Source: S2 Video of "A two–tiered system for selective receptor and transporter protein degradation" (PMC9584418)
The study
The authors use live-cell imaging and organelle biochemistry in budding yeast (Saccharomyces cerevisiae) to study the fate of surface proteins when genes of the ESCRT machinery, which sorts proteins at endosomes, are deleted.

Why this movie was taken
It follows the methionine transporter Mup1, tagged with GFP, in live vps27Δ cells (lacking an ESCRT-0 component) treated with cycloheximide, used here to trigger Mup1 down-regulation (methods: 100 µM, 90 min, 30°C). FM4-64 stains vacuole membranes. Imaging is HILO fluorescence microscopy of a single optical section about 1 µm into the sample, at 30°C. Three panels show the same field: two inverted greyscale panels (dark = more signal) and a colour merge (green and red, overlap yellow). Judging from the merge, the left panel is probably Mup1-GFP (green) and the middle one FM4-64 (red); the panels are unlabelled. There are 26 frames; frame interval and scale are not given.

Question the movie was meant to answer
Where is Mup1-GFP relative to the vacuole membranes, and do its distribution and the shape or arrangement of the vacuoles change over time?

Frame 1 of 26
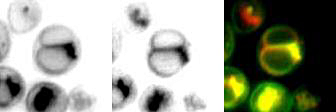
These budding yeast cells are handling Mup1, a plasma-membrane methionine transporter. In normal cells, cycloheximide triggers Mup1 ubiquitination and endocytosis; ESCRT-0, which contains Vps27, then captures it on endosomes and passes it to later ESCRTs, which bud it into intralumenal vesicles. Endosome-vacuole fusion delivers these to the lumen for destruction. Without Vps27 that sorting fails, so the experiment asks where internalized Mup1 goes and whether it can reach the vacuole another way.

In the central cell, two large vacuoles outlined by FM4-64 press together, flattening into a shared boundary, the arrangement expected of docked vacuoles. Mup1-GFP lies on this boundary more strongly than on the outer vacuole membranes, although two stacked membranes would by themselves raise both signals there. The brightest Mup1 sits with FM4-64 in a wedge where the vacuoles meet at the cell edge, probably a class E compartment, the swollen endosome typical of ESCRT mutants. Faint GFP also fills both lumens, which could be cleaved GFP or out-of-focus light, and a weak rim suggests some Mup1 remains at the cell surface. Neighbouring cells carry similar dense deposits. If docked vacuoles fuse, their boundary membrane could be released into the lumen with its Mup1; this frame alone cannot show that.

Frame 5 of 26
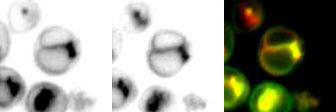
The two vacuoles stay docked without fusing: their shared boundary runs unbroken from edge to edge, and the lumens remain separate. The boundary is not rigid, however. It tips up slightly toward the Mup1-rich wedge at frame 2, is nearly level at frame 3 and is tipped again at frames 4 and 5, a rocking of only a few degrees. This suggests that the membranes remain pliable and shift against each other while held together, probably by tethers and SNAREs as in other yeast vacuoles, although slight cell rotation or focus drift could also tilt them.

The wedge keeps its place at the vacuole junction, as expected for a class E compartment that holds Mup1 rather than sorting it inward. It looks a little smaller, and Mup1 on the boundary is about a fifth fainter than at frame 1, but the outer vacuole membranes, both lumens and the neighbouring cells dim as well. The change is therefore in overall image brightness, and gives no sign that Mup1 is leaving the boundary or the wedge. The neighbouring cells also retain their dense deposits.

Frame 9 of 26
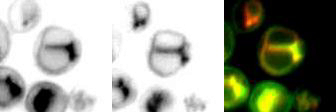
The two central vacuoles may now be starting to fuse at the edge of their contact opposite the Mup1-rich wedge. Through frame 8 their outer membranes still dip inward where they meet there. By frame 9 that cleft has smoothed into a nearly straight contour, and the Mup1-GFP boundary stops just short of it. In other yeast, vacuoles commonly fuse around the ring bordering the contact: the outer membranes join while the boundary is cut free. That would explain both changes, but FM4-64 still appears to reach the edge and the gap is near the resolution limit, so a tilt or focus shift remains possible.

The boundary has also returned to level, so its earlier slope was a reversible movement rather than progressive remodelling. It stays anchored at the wedge, still rich in Mup1, and neither lumen brightens, so there is no sign of Mup1 delivery yet. In the small neighbour, FM4-64-bright bodies regroup beside a ring-shaped vacuole, showing mobile endosomes or vacuoles, or a shift in the plane imaged.

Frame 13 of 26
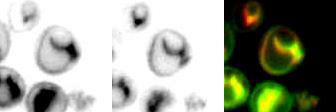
The two central vacuoles have most likely fused at the edge opposite the Mup1-rich wedge, supporting the earlier suspicion. Through frame 10 FM4-64 still ties the boundary to that side. By frame 11 its end has swung inward, and by frame 13 it curls up as a hook, separated from the outer membrane by a strip of lumen. The outer membranes now form one smooth, rounder contour.

This fits fusion at the contact rim: the outer membranes join, and the boundary becomes a flap hinged at the wedge. Release was abrupt, within about one frame, with slower curling afterwards, probably because the flap is no longer held taut. The flap still carries Mup1-GFP and FM4-64, so cutting it off would put Mup1 in the lumen without ESCRT sorting. It has not detached here, and the wedge remains the densest Mup1 deposit.

One observation counts against complete mixing: the lumen inside the hook is still only about 60% as bright in Mup1-GFP as the lower lumen, much as the upper vacuole was before. Out-of-focus light could explain this, but since the hook's tip fades near the upper membrane, an intact upper vacuole bulging into the lower one is not fully excluded.

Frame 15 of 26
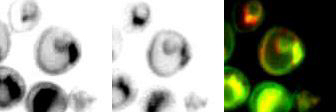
The boundary flap has folded into a compact, rounded body inside the merged vacuole, but it has not been cut free. In frame 14 it is still a U-shaped sheet whose FM4-64 reaches the wedge. By frame 15 FM4-64 marks a paler, filled disc, with clear lumen below it and on the side away from the wedge. Toward the wedge, however, FM4-64 stays more than three times brighter than the lumen, and Mup1-GFP joins the body to the wedge without a break, so a hinge probably persists. A sheet without a taut rim would be expected to curl up, and seeing it partly face-on could explain the even signal.

Both markers also rise between the body and the upper outer membrane, where the lumen was pale at frame 13. This is probably flap membrane lying face-on; a blurred wall of an intact upper vacuole is the alternative and is still not excluded. The body carries Mup1 and FM4-64, so this membrane is being folded inward without Vps27, apparently by vacuole fusion. In earlier work, vacuole fusion took in boundary membrane carrying the transporter Hxt3 as an intralumenal fragment, without needing the ESCRT-II protein Vps36 (PMC6299085). The densest Mup1 stays behind in the wedge, now flattened against the vacuole edge. The lumen has not clearly brightened, so breakdown of the body is not visible.

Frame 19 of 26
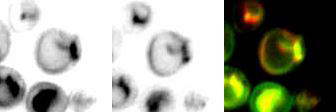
The internalized membrane has not floated free. Through frames 16–18 Mup1-GFP joins it to the wedge without a break, and a fainter haze of both markers reaches from it to the upper outer membrane. By frame 19 Mup1-GFP and FM4-64 both trace it as a short, slanting tongue that runs back to the wedge. A released vesicle would be expected to drift through the lumen, so the flap is probably still hinged.

The disc gradually pales and narrows: between frames 15 and 19 both its markers fall by about a quarter relative to the outer vacuole membrane. The neighbouring cells brighten up to frame 17 and then return close to their frame 15 level, so bleaching of the whole field does not explain this local loss. The flap may be folding up or turning edge-on, partly drawing back into the surrounding membrane, or leaving the focal plane.

The merged vacuole keeps a rounded outline, while the wedge becomes a narrower cap that bulges beyond it, its FM4-64 looking patchy. This suggests a class E compartment pressed against the vacuole but still distinct from it. The lumen does not brighten, giving no sign that Mup1 is being broken down.

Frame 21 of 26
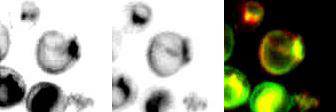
The internalized membrane remains attached as a flap beside the wedge, with no sign of release into the lumen. In frame 20 FM4-64 shows it as a longer, slanting tongue with Mup1-GFP along it, pointing back toward the wedge, and a fainter Mup1 limb runs from its tip up to the outer membrane. By frame 21 the tongue is paler, and Mup1 forms a diffuse band across the middle of the vacuole. The flap has probably turned partly face-on or moved out of the optical section, spreading its signal; gradual merging back into the surrounding membrane is also possible.

The wedge remains the densest Mup1 deposit and stays pressed against the vacuole. Its FM4-64 patches have become a nearly continuous bar, so its patchiness was not lasting fragmentation. Mup1-GFP looks stronger at frame 21 on the outer vacuole membrane and in the wedge, but the neighbouring cells rise together, pointing to a change in image scaling. The clear parts of the lumen do not brighten, so there is no sign of Mup1 delivery or breakdown.

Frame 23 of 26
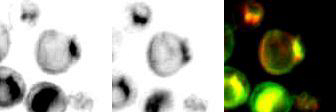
The internalized flap fades from this plane, leaving the merged vacuole with a more even lumen beside the wedge. In frame 22 Mup1-GFP still forms a faint band reaching toward the wedge, and a small Mup1 bead sits on the vacuole edge opposite it, while the FM4-64 tongue is already diffuse. By frame 23 the Mup1 band and the bead are gone, leaving a vague Mup1 patch under the upper membrane, and only a weak FM4-64 smudge remains. The whole Mup1 image is dimmer at frame 23, neighbours included, which exaggerates the fading. FM4-64 on the outer vacuole membrane stays clear, however, so the loss of the tongue is not just dimming.

The flap may have been cut free and drifted out of focus, been broken down by lumenal hydrolases, or flowed back into the surrounding membrane. Breakdown should leave protease-resistant GFP in the lumen, but the lumen dims together with the outer membrane rather than gaining on it, so there is no evidence for it here.

The wedge remains the densest Mup1 deposit, though its bright area is smaller at frame 23, and its FM4-64 is lumpy again. This suggests a persistent class E compartment whose membranes shift without visibly emptying into the vacuole.

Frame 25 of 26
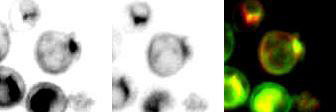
The merged vacuole remains a single compartment, but its interior is not as even as it looked at frame 23. In frame 24 Mup1-GFP gathers in a faint patch at the vacuole edge opposite the wedge, close to where the bead lay at frame 22, and diffuse Mup1 reappears across the middle. By frame 25 that patch is weaker, diffuse Mup1 lies beside the wedge and across the middle, and FM4-64 shades the upper half above a paler lower lumen, much as it did at frames 21–23. Soluble GFP should spread evenly, so this mottling is not what released, cleaved GFP would give. It fits membrane, perhaps the flap or its remnant, lying face-on or just outside the optical section, although signals this weak could be noise or outer membrane slightly out of focus. No distinct vesicle is visible, so the flap's fate stays open.

The wedge becomes shorter and more compact by frame 25, with its FM4-64 fading at the lower end. Its Mup1 core persists, but its bright area has stayed small since frame 23 although the neighbouring cells have regained their brightness. Part of the probable class E compartment may therefore have moved out of this plane or been remodelled.

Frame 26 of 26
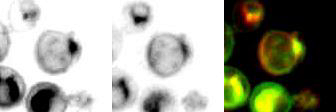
The movie ends with the central cell's two vacuoles merged into one stable compartment: FM4-64 and weaker Mup1-GFP trace a closed, rounded membrane, and no boundary has re-formed across it. The FM4-64 shading of the upper half is no longer distinct, mainly because the lower lumen has become mottled to a similar level, so it could be noise, membrane near the focal plane or a dispersed remnant of the flap. Neither a free vesicle nor a clear rise in lumenal GFP is visible, so the movie shows Mup1-bearing boundary membrane entering the merged vacuole, but not its release or breakdown.

The wedge lengthens slightly again, with FM4-64 tapering along the vacuole edge. Its dense Mup1 core persists, yet since frame 23 its bright area has been about a quarter smaller than before fusion, while neighbouring deposits have not shrunk in Mup1. Loss from this plane, reshaping or some loss of Mup1 could each explain that. The lasting core fits a class E compartment that keeps trapping Mup1 without Vps27, while vacuole fusion probably offers an ESCRT-independent way inward for the fraction on the boundary.

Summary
In wild-type yeast, ESCRTs sort internalized Mup1 into endosomal vesicles that vacuoles degrade. Without Vps27, the central cell holds its densest Mup1 in an FM4-64-positive wedge, probably a class E compartment, pressed against its vacuoles. At frame 1 two docked vacuoles share a flat boundary that also carries Mup1. The boundary rocks slightly through frame 8 but stays intact. Around frames 9–11 its end opposite the wedge comes free, and by frame 13 it curls inward, as expected if the outer membranes fuse at the contact rim. The boundary becomes a flap that folds into a compact body by frame 15 without losing its link to the wedge, and is still a tongue there at frames 19–20. It fades by frame 23, leaving one rounded vacuole through frame 26. Fusion therefore most likely moves Mup1-bearing membrane inward without Vps27, but neither a freed vesicle nor clear breakdown is seen. The wedge keeps a dense Mup1 core throughout, although its bright area is about a quarter smaller at frames 23–26 than before fusion.

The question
The movie answers the question partly. Mup1-GFP is concentrated in the wedge beside the vacuoles, is present on their shared boundary, and is weaker on the outer membranes (frames 1–9). The vacuole arrangement clearly changes: two docked vacuoles become one rounded compartment (frames 9–15, stable to 26). Mup1 distribution changes with it, as boundary Mup1 moves inside on the flap (frames 13–20) and is largely lost from this plane by frame 23. Whether that Mup1 was released and degraded, returned to the outer membrane, or left focus is unresolved. Overall brightness fluctuates between frames and the wedge is saturated, so small intensity changes, and the share of Mup1 in each place, cannot be read. This is one event in one optical section, without a time scale or a wild-type comparison. Earlier work from other strains describes boundary membrane taken in as an intralumenal fragment during vacuole fusion, without ESCRTs, and reports that Mup1 is still degraded this way, less efficiently, when ESCRT genes are deleted (PMC6299085).

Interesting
1. The boundary opens opposite the wedge and stays hinged beside it. The study's movie of Ste3-GFP in a heat-stressed vps27Δ cell looks similar: the boundary's end away from a dense wedge comes free, and the rest stays beside the wedge to the last frame. The class E compartment may stabilize that side of the contact, or fusion may simply start far from it. Confidence is still low, from two cells. Scoring opening sites in many cells, with fusion proteins tagged, would test this.

2. The flap lingers instead of promptly becoming a free vesicle. In the study's vps36Δ movie, by contrast, the boundary appears to end as compact bodies inside the lumen, away from the outer membrane. Scission may be slow here, or the flap may partly flow back, reducing Mup1 delivery. Persistence to about frame 20 is fairly secure; its fate is not. Fast volumetric imaging with photoconverted boundary Mup1, plus protease-deficient cells to preserve vesicles, could separate release, return and breakdown.

3. The wedge touches the vacuole throughout yet never visibly empties into it, although the two vacuoles apparently fuse. The compartment may lack fusion competence. Its late shrinkage in this plane is not matched by a lumenal GFP rise, so a shift in depth or reshaping is as likely as transfer. Localizing Rab7 (Ypt7), HOPS and SNAREs, or activating Ypt7, would test this; electron tomography could check whether the membranes are already continuous.

